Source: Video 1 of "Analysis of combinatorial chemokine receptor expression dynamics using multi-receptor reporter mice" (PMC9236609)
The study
The authors made transgenic mice in which four spectrally distinct fluorescent proteins report expression of the inflammatory chemokine receptors CCR1, CCR2, CCR3 and CCR5, and use them to study receptor expression on leukocytes at rest and in inflammation.

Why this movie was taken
To try the reporters in live imaging, after flow cytometry and fixed sections. It shows resting (uninflamed) mammary gland from a reporter mouse. The caption says in vivo; the methods describe live glands in glass-bottom dishes at 37°C, on a spinning disc confocal. Reporters: Clover for CCR1, mRuby2 for CCR2, mTagBFP2 for CCR3, iRFP682 for CCR5. Display colours are not stated; presumably green, red, blue and magenta in that order. No cell-type marker was added. Single panel, scale bar 20 µm. The frame interval and duration are not given, and it is not stated whether the file is one continuous field; many frames are repeats.

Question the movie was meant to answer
Can cells carrying each reporter be seen in living tissue, alone or in combination, and what do they do over time?

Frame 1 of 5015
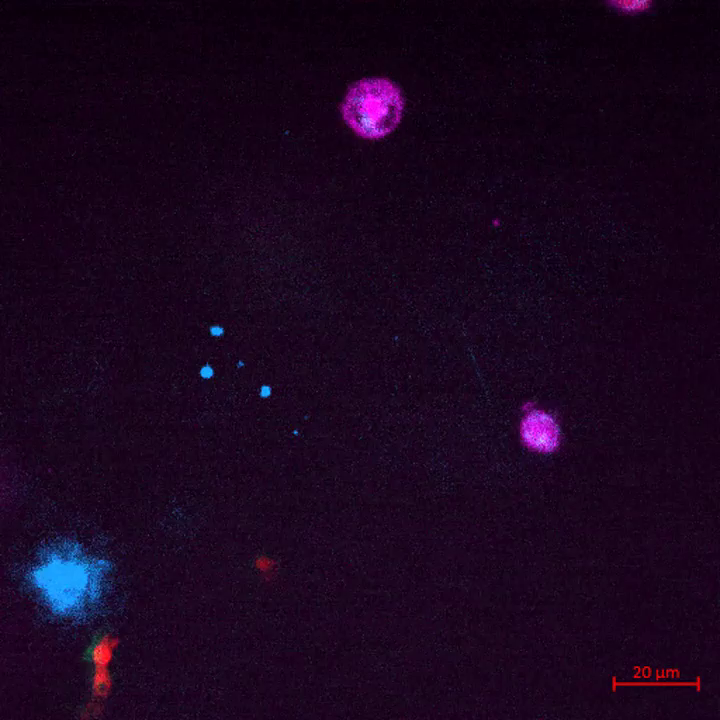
The resting mammary gland is a fatty, collagen-rich stroma threaded with ducts and patrolled by leukocytes. CCR1, CCR2, CCR3 and CCR5 are G-protein-coupled receptors that let these cells sense chemokines and steer into and through tissue. In other work, CCR2 typifies monocytes, CCR3 eosinophils and CCR5 many tissue macrophages. Each reporter protein shows that a cell expresses the gene; it does not track receptor on the surface. The experiment asks which receptors a living cell expresses, alone or together, and how that cell behaves.

Assuming the presumed channel assignment, the gland holds sparse, well-separated reporter-positive cells, as expected without inflammation. Two compact, rounded cells, about 10 and 15 µm across, carry mainly CCR5 reporter, and a third is cut off at the field edge. The larger has a bright centre inside a rim, with some CCR3-channel signal that could be co-expression or autofluorescence. A narrow, elongated CCR2-reporter cell, or several in a row, abuts a weak CCR1 signal, either overlap or a neighbour. Beside it lies an intense, diffuse CCR3-channel body. The 2–3 µm spots in that channel are too small for whole leukocytes and are probably fragments or autofluorescent granules. Motility cannot be judged yet.

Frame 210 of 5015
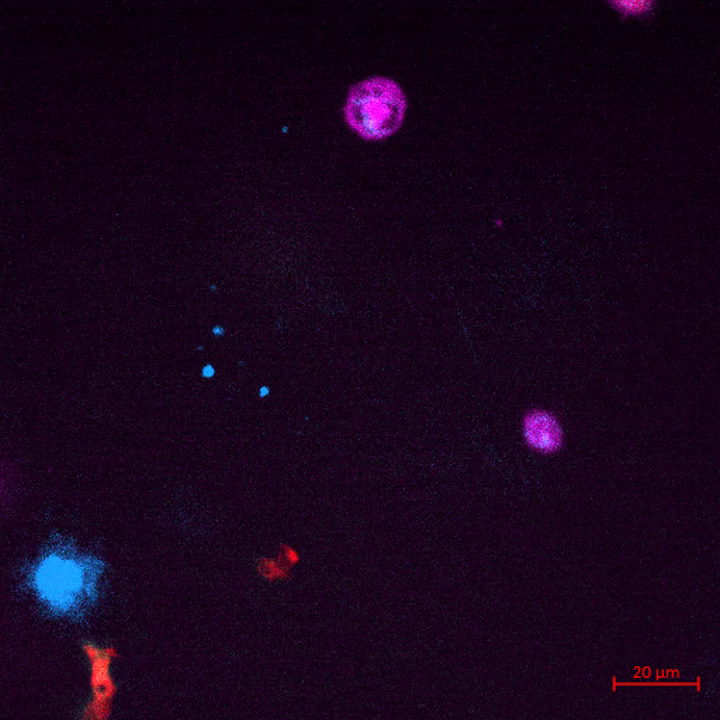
The gland's leukocytes divide into anchored and roaming cells. A CCR3-reporter cell enters at the field edge and wanders in steps of roughly 15–20 µm per time point, turning often; a second enters from the opposite side and crosses the tissue. Each position follows on from the last, which fits crawling leukocytes better than separate residents of other depths.

Later, cell-sized signals carrying both CCR1 and CCR2 reporters appear. One travels toward the larger CCR5-reporter cell with its CCR2 signal leading and its CCR1 signal trailing. One co-expressing cell that crawls between the two exposures would look like this, though two touching cells remain possible.

The CCR5 cells fade together while the central CCR2 cell fills out in place, so focus drifts rather than expression changing. This corrects my first note: the diffuse CCR3 body is the out-of-focus part of a compact cell about 11 µm across, eosinophil-like in size. The whole layout then jumps back, most likely because the recording restarts at the same or a neighbouring depth. The forks and lobes on both CCR2 cells probably reflect actin-driven remodelling, since the central cell also loops and splits its edge within the run.

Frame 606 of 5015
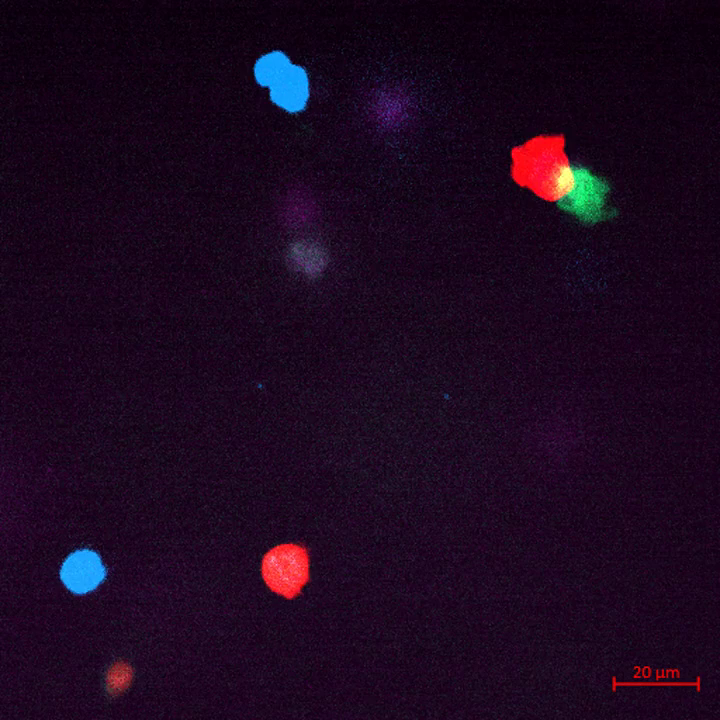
A CCR1/CCR2-reporter leukocyte crawls steadily through the gland while its neighbours stay put. It enters near one corner of the field, climbs along the margin and turns inward, covering about 14 µm per time point. At almost every step its CCR2 signal lies ahead and its CCR1 signal 5–12 µm behind along the path, whichever way it is heading, whereas stationary cells show no such split. One moving co-expressing cell exposed for CCR1 first explains this better than two touching cells. A second CCR1/CCR2 cell crosses the opposite edge with the same order.

The CCR3-reporter cells also roam: the now two-lobed one is the latest position of a cell followed across the field in steps of about 18 µm. A compact CCR3 cell beside the CCR2 cells stays anchored, so tissue drift cannot explain these moves.

The CCR5-reporter cells fade gradually and together as focus drifts, so they have not lost expression. The central CCR2 cell keeps its place while points and lobes come and go on different faces before it rounds up, probably actin-driven probing, although the drifting focal slice makes it look fuller. No interval is given, so speed is unknown.

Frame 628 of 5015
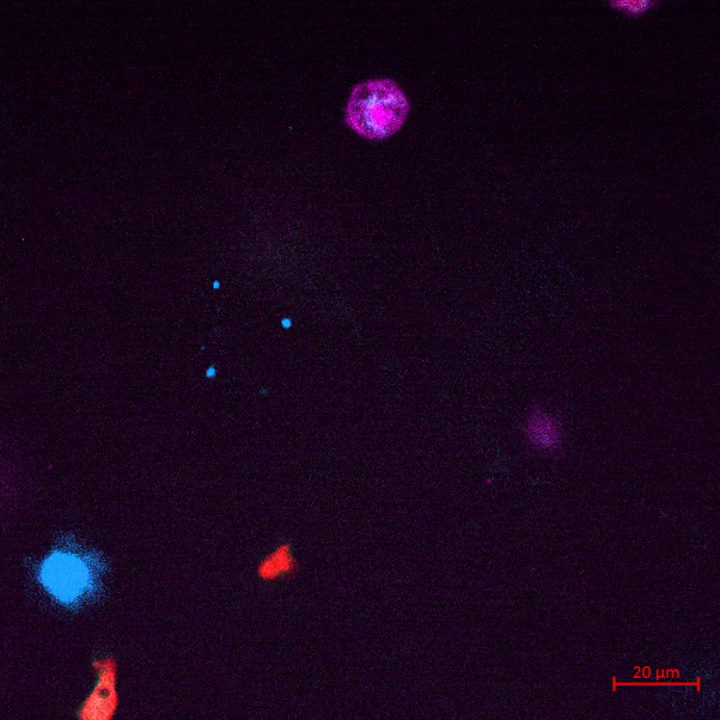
A CCR1/CCR2-reporter leukocyte probably crawls through the gland while its neighbours stay anchored. During the interval, at a moment when only CCR1 signal is present, a bright cell lies roughly 40 µm from the earlier CCR1 position, past the CCR2 position and on much the same line. Its tapered tail points back the way it came, as in a migrating leukocyte with a contracting rear. This order favours one co-expressing cell caught first by its CCR1 and then by its CCR2 exposure. With its neighbours still in place, drift is unlikely. The stationary CCR2 cells also give faint CCR1-channel signal, either low co-expression or spillover/autofluorescence.

The migrating cell is absent from the current view because the layout has jumped back to the start of the recording, before it arrived. The CCR1-only view is probably an unfinished last time point. The restarted view is close to the opening one but not identical, so it is most likely the same moments at a neighbouring depth, and the return of the CCR5 cells is not new expression. From there, the central CCR2 cell elongates and its neighbour forks around a 2 µm reporter-free gap, probably by protrusive remodelling. The CCR5 cells hold shape and place.

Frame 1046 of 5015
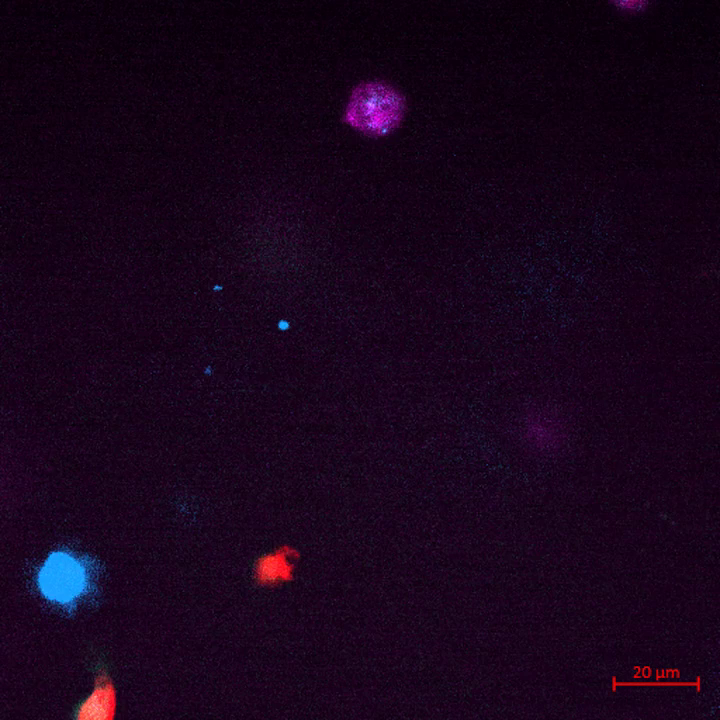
Resident CCR2-reporter cells probably keep probing the stroma from a fixed spot while other leukocytes travel past. The central CCR2 cell now holds a curled protrusion around a 2–3 µm reporter-free gap. During the interval its projections appear on different sides before it becomes fuller and rounder, which suits actin-driven surveillance. The gap could be an engulfing cup or a fold around a matrix fibre.

Two CCR3-reporter cells roam with frequent turns, each moving about 15–20 µm per time point. CCR1/CCR2 cells cross the tissue with their CCR2 signal leading, as single crawling co-expressing cells would. The CCR5-reporter cells stay rounded and fade together as focus drifts. Late in each run a CCR5 cell sharpens beside one with signal in several channels, either multiple receptors or autofluorescence.

The same paths recur in every run, while fixed cells differ in focus a little more each time. The file therefore probably shows one short time-lapse at successive depths. The CCR2 cell's loops and points return at the same moments in neighbouring runs, so they are real, rapid changes rather than slices of a fixed shape. The neighbouring CCR2 cell's lost gap and taper, by contrast, may reflect the new depth.

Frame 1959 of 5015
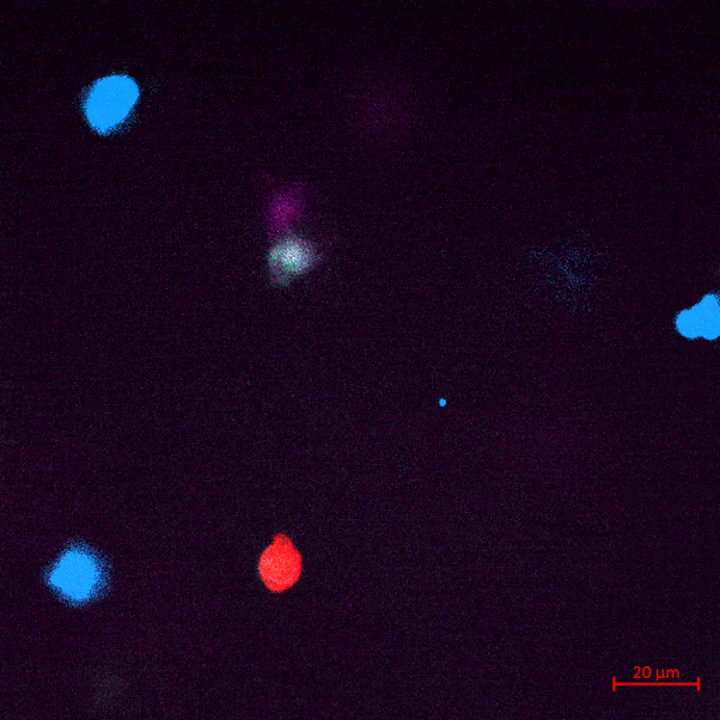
The gland's leukocytes keep the same division between anchored and roaming cells, with no sign of a lasting change. A multi-reporter cell, now visible, touches a CCR5-reporter neighbour; they sharpen as the CCR5 cell seen earlier fades, so this is focus rather than expression. When sharpest, the neighbour also gives CCR2-channel signal, refining my note that it was a CCR5 cell: it may co-express both, as monocyte-derived macrophages can in other work (PMC13196878). Signal in all channels could still be autofluorescence.

These anchored cells shift together by only about 4 µm, including a persistently stationary CCR3-reporter cell near the central CCR2 cell, so that is passive tissue drift. Another CCR3 cell crawls in turning steps of about 18 µm straight past the touching pair: at one moment its sharp body lies against both cells, and soon after it is well beyond them. This brief meeting suggests contact, but not signalling. The central CCR2 cell has rounded up with one small cap after extending points on opposite sides. CCR1/CCR2 pairs split in different directions at the same moment, which rules out simple channel misalignment and supports fast-moving co-expressing cells.

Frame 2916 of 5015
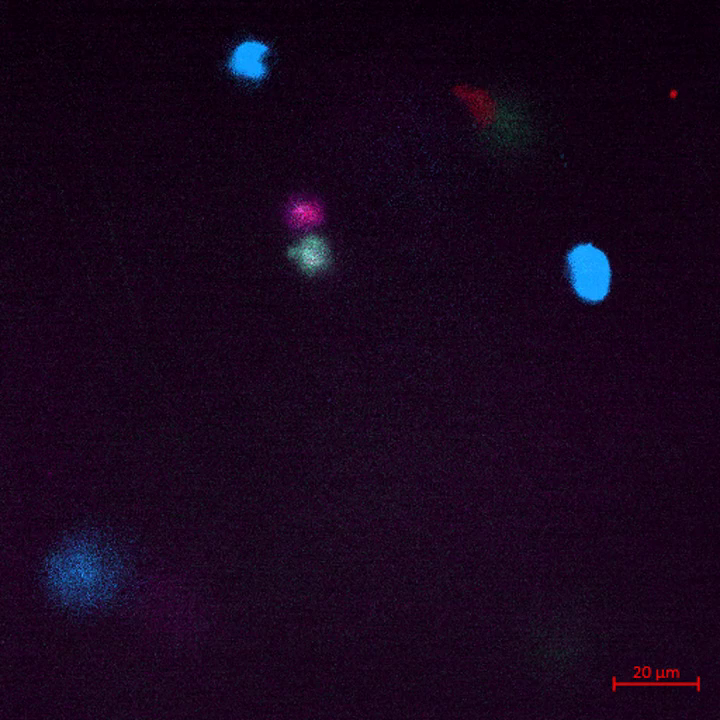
The touching pair behaves like two resident, probing phagocytes. The multi-reporter cell extends short processes that appear on different sides before they retract or leave focus, and its 10 µm body stays joined to its CCR5-reporter neighbour. The processes carry mainly CCR1 signal. That favours genuine CCR1 reporter filling the cytoplasm over granule autofluorescence, though the body's other channels remain uncertain.

The neighbour, with clear CCR2-channel signal, first looks spiky and then rounded, correcting my view that CCR5 cells simply stay rounded; focal drift may contribute. The pair dims now as the CCR3-reporter cell farther along sharpens. Both shift together by several micrometres, so this is focal and lateral drift, not lost expression.

A roaming CCR3 cell visits the pair. It comes in from beyond the resident CCR3 cell, presses its sharp body into the notch between the two cells with a gap under 1 µm, and is on the far side of the CCR5-reporter cell one time point later. The pair stays joined and does not follow. This close, brief contact may be sampling or simply a shared path. Two CCR1/CCR2 cells are present at once, so at least two roam here. The recurrence of this layout fits the same recording shown at another depth.

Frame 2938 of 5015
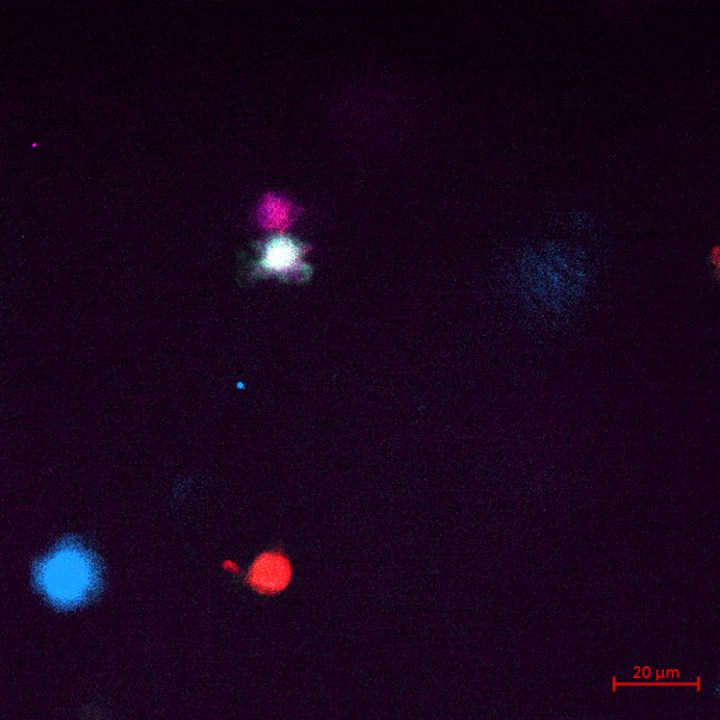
A roaming leukocyte, very likely expressing both CCR1 and CCR2, again moves while its anchored neighbour stays put. At a moment with only CCR1 signal, a bright CCR1-reporter cell lies about 20 µm from the earlier CCR1 blur, beyond the CCR2 wedge and on roughly the same line. The multi-reporter cell has not moved, so drift cannot explain the step. This repeats the CCR1-then-CCR2 order seen before and supports one crawling cell over two touching ones, though identity between time points remains inferred.

The CCR1-only view is probably an incomplete last time point before replay. The sudden 6–7 µm shift of the touching pair and the returned processes are therefore not regrowth. With the pair in focus, the multi-reporter cell spreads thin, mainly CCR1-positive processes on both sides, probably actin-driven probes. Elsewhere, a round 10 µm CCR2-reporter cell lies beside a small CCR2-positive piece, perhaps a process joined out of plane or a shed fragment.

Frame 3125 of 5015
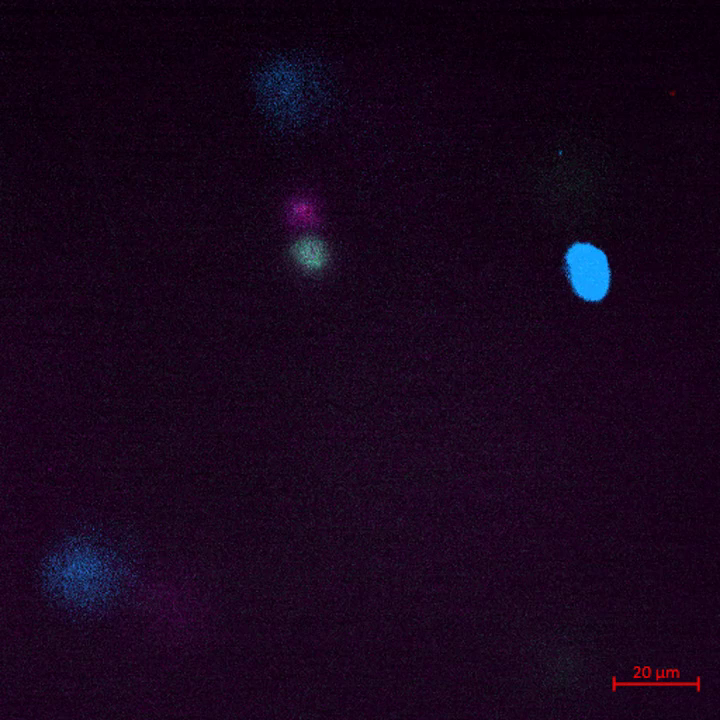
The touching pair are both active probers, a resident-phagocyte-like behaviour. The CCR5-reporter cell, which also gives CCR2-channel signal, sends two thin processes about 5–7 µm outward on the side away from its partner. These are lost as its body gets sharper and brighter, so probable retraction explains this better than simple defocus, though the plane also shifts through the cell. The multi-reporter cell keeps changing its short, CCR1-rich processes, yet the contact persists. Both now look smooth and dim because focus has moved toward the persistent CCR3-reporter cell, now sharp.

A roaming CCR3 cell again passes the pair. Lobed as it approaches, it lies against both cells in sharp focus for one time point, then is about 25 µm beyond them. Its successive positions, 15–20 µm apart per time point, form one turning path, as expected of a crawling leukocyte. CCR1/CCR2 cells again pass through, two at once, each with CCR2 leading and CCR1 trailing.

The round CCR2 cell's small piece vanishes, then reappears touching the body, favouring a process over a shed fragment. The cell then leaves focus.

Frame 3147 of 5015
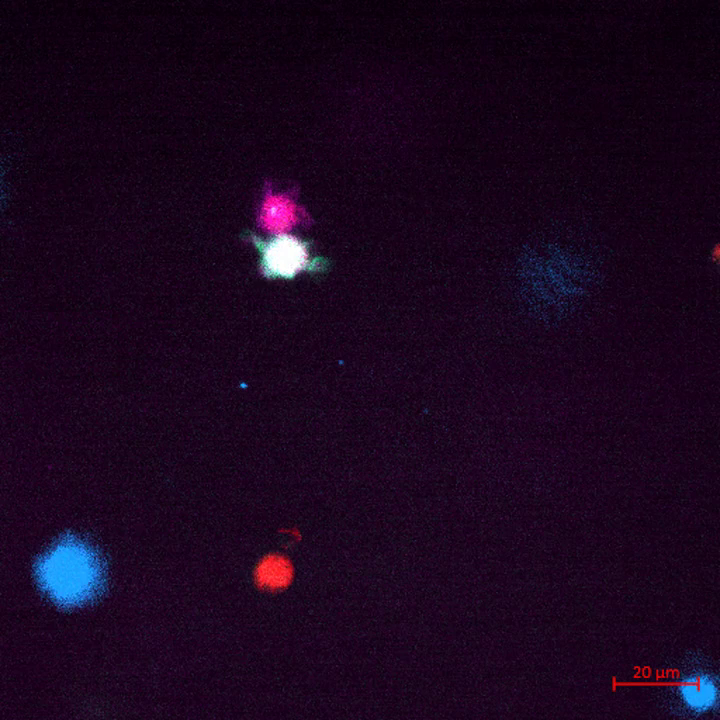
The CCR2-reporter cell probably redeploys its protrusions without moving its body. A small side bud disappears while a thin, hooked CCR2-positive process takes shape on another face, arching about 5 µm from the cell edge where only a speck showed before. Because the body stays round, bright and in place, this supports actin-driven probing and further weakens my shed-fragment idea, though the hook's base is faint.

The touching pair does the same. The CCR5-reporter cell develops clearer spikes, mostly facing away from its partner. The multi-reporter cell swaps several short CCR1-rich processes for a thin one and a blunt one on opposite sides, with contact kept.

CCR3-reporter cells differ: one holds position, while another appears at the field edge, having migrated in or come into focus. Before the probable replay restart, a CCR1-only view shows a CCR1-reporter cell about 40 µm from an earlier CCR1 blur, consistent with roaming, but identity is unproven. The pair's sudden return to brightness reflects that restart, not new expression.

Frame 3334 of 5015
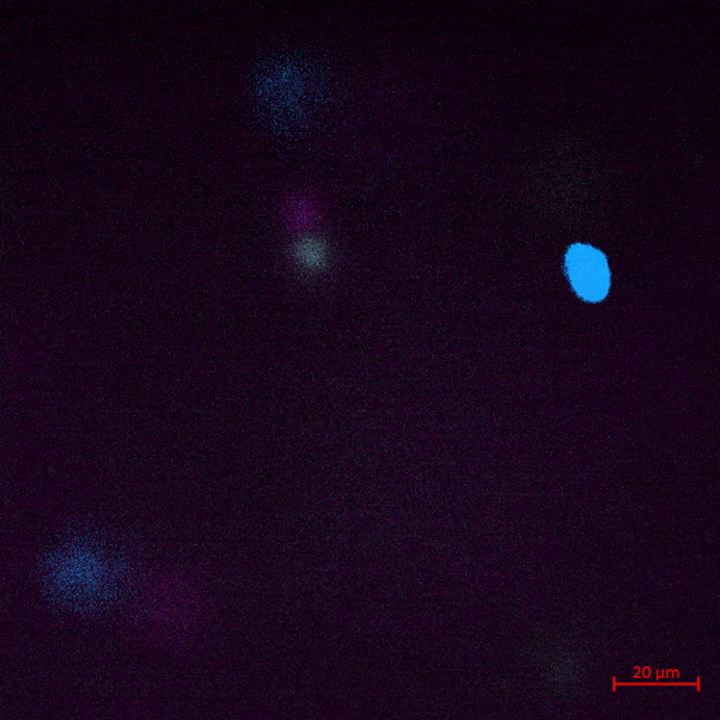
The touching pair remodels its edges without migrating or separating. The multi-reporter cell replaces processes on opposite sides with a CCR1-rich cluster on the face away from its partner, then with short lateral projections, as actin-driven probing would. The CCR5-reporter cell loses its two longest spikes while still sharp, supporting retraction. The pair and the persistent CCR3-reporter cell share a shift of about 7 µm. The pair then dims as that CCR3 cell sharpens into a stationary oval, so this is tissue and focal drift.

A roaming CCR3 cell moves past them on one turning path. It approaches from the oval cell, lies against both members of the pair for one time point with a gap under 1 µm, and is a blur on the far side of the CCR5-reporter cell at the next. Neither partner visibly turns or follows. CCR1/CCR2 cells again cross the tissue, CCR2 leading.

The round CCR2 cell dims before a small CCR2-positive spot beside it does, so its process probably extends into another plane. The same events occurred in the previous run at slightly different focus, so this is another depth of the same moments: it confirms their shapes but is not a second occurrence.

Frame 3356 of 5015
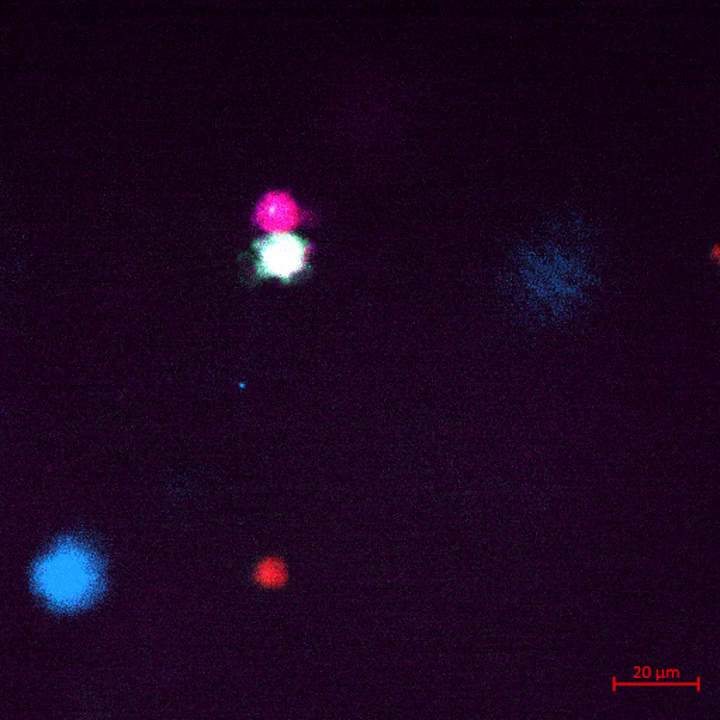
The touching pair and the round CCR2-reporter cell rework their edges while their bodies stay anchored to within about 1 µm. Once the view brightens, the multi-reporter cell draws in its sharp CCR1-rich processes, leaving short stubs and one faint, blunt lobe. The CCR5-reporter cell swaps spikes on its far side for a bud about 4 µm long on its flank. The CCR2 cell loses its small side bud. With bodies sharp and unmoved, local actin-driven extension and retraction fits best, though small focal changes could hide thin processes.

Before that brightening, a CCR3-reporter cell sharpens into a body with a bright cap, about 12 µm from an earlier diffuse signal, while the oval CCR3 cell stays fixed. If it is the same cell, it migrated. A CCR1 blur likewise shifts by nearly 20 µm, with faint CCR2 signal beside it.

The pair's abrupt return and 7 µm jump are probably another replay restart, so the bud loss likely repeats one already described.

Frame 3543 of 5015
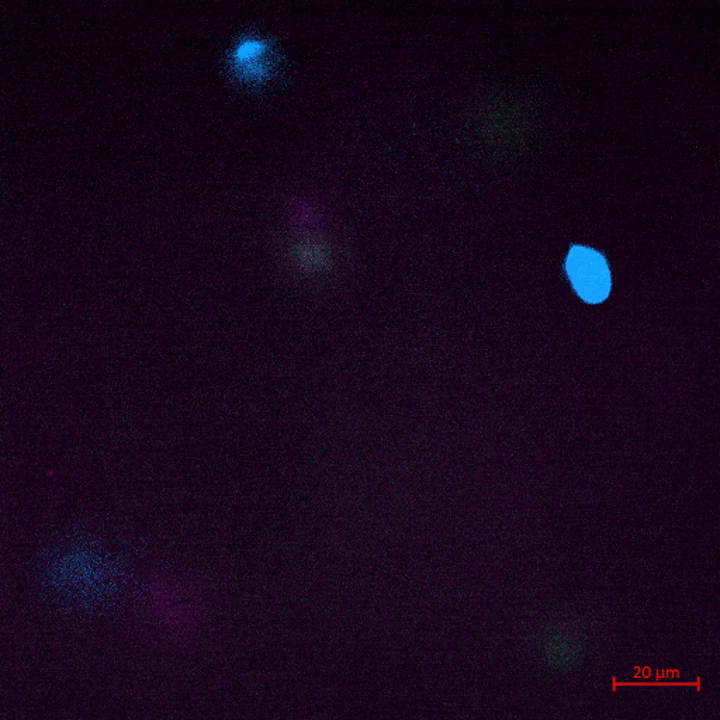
CCR3-reporter cells show two behaviours here, roaming and residence, probably eosinophil-like cells in both states. In other work, mice lacking the eotaxin CCL11 have fewer eosinophils and sparser branching in the mammary gland, and CCR3 loss depletes one eosinophil subset there (PMC10357480). The oval CCR3 cell sharpens in place and tapers slightly at one end. A diffuse CCR3 cell near the round CCR2 cell also stays put as it fades, so at least two are anchored. The roaming sightings join into two turning paths, with steps of about 15–20 µm per time point: one cell wanders in one corner and leaves, while another enters near the oval cell. The second, compact and indented, comes within about 10 µm of the touching pair and is next seen blurred against the far side of the CCR5-reporter cell, so it passed close by.

The pair keeps probing. The multi-reporter cell's CCR1-rich processes shift to its far face, fan into separate fingers, then give way to a lateral stub. The CCR5-reporter cell loses its flank bud while sharp and becomes angular, with short spikes. Contact persists.

Fading runs from the round CCR2 cell to the pair as faint CCR5 signal emerges elsewhere, so focal drift explains it.

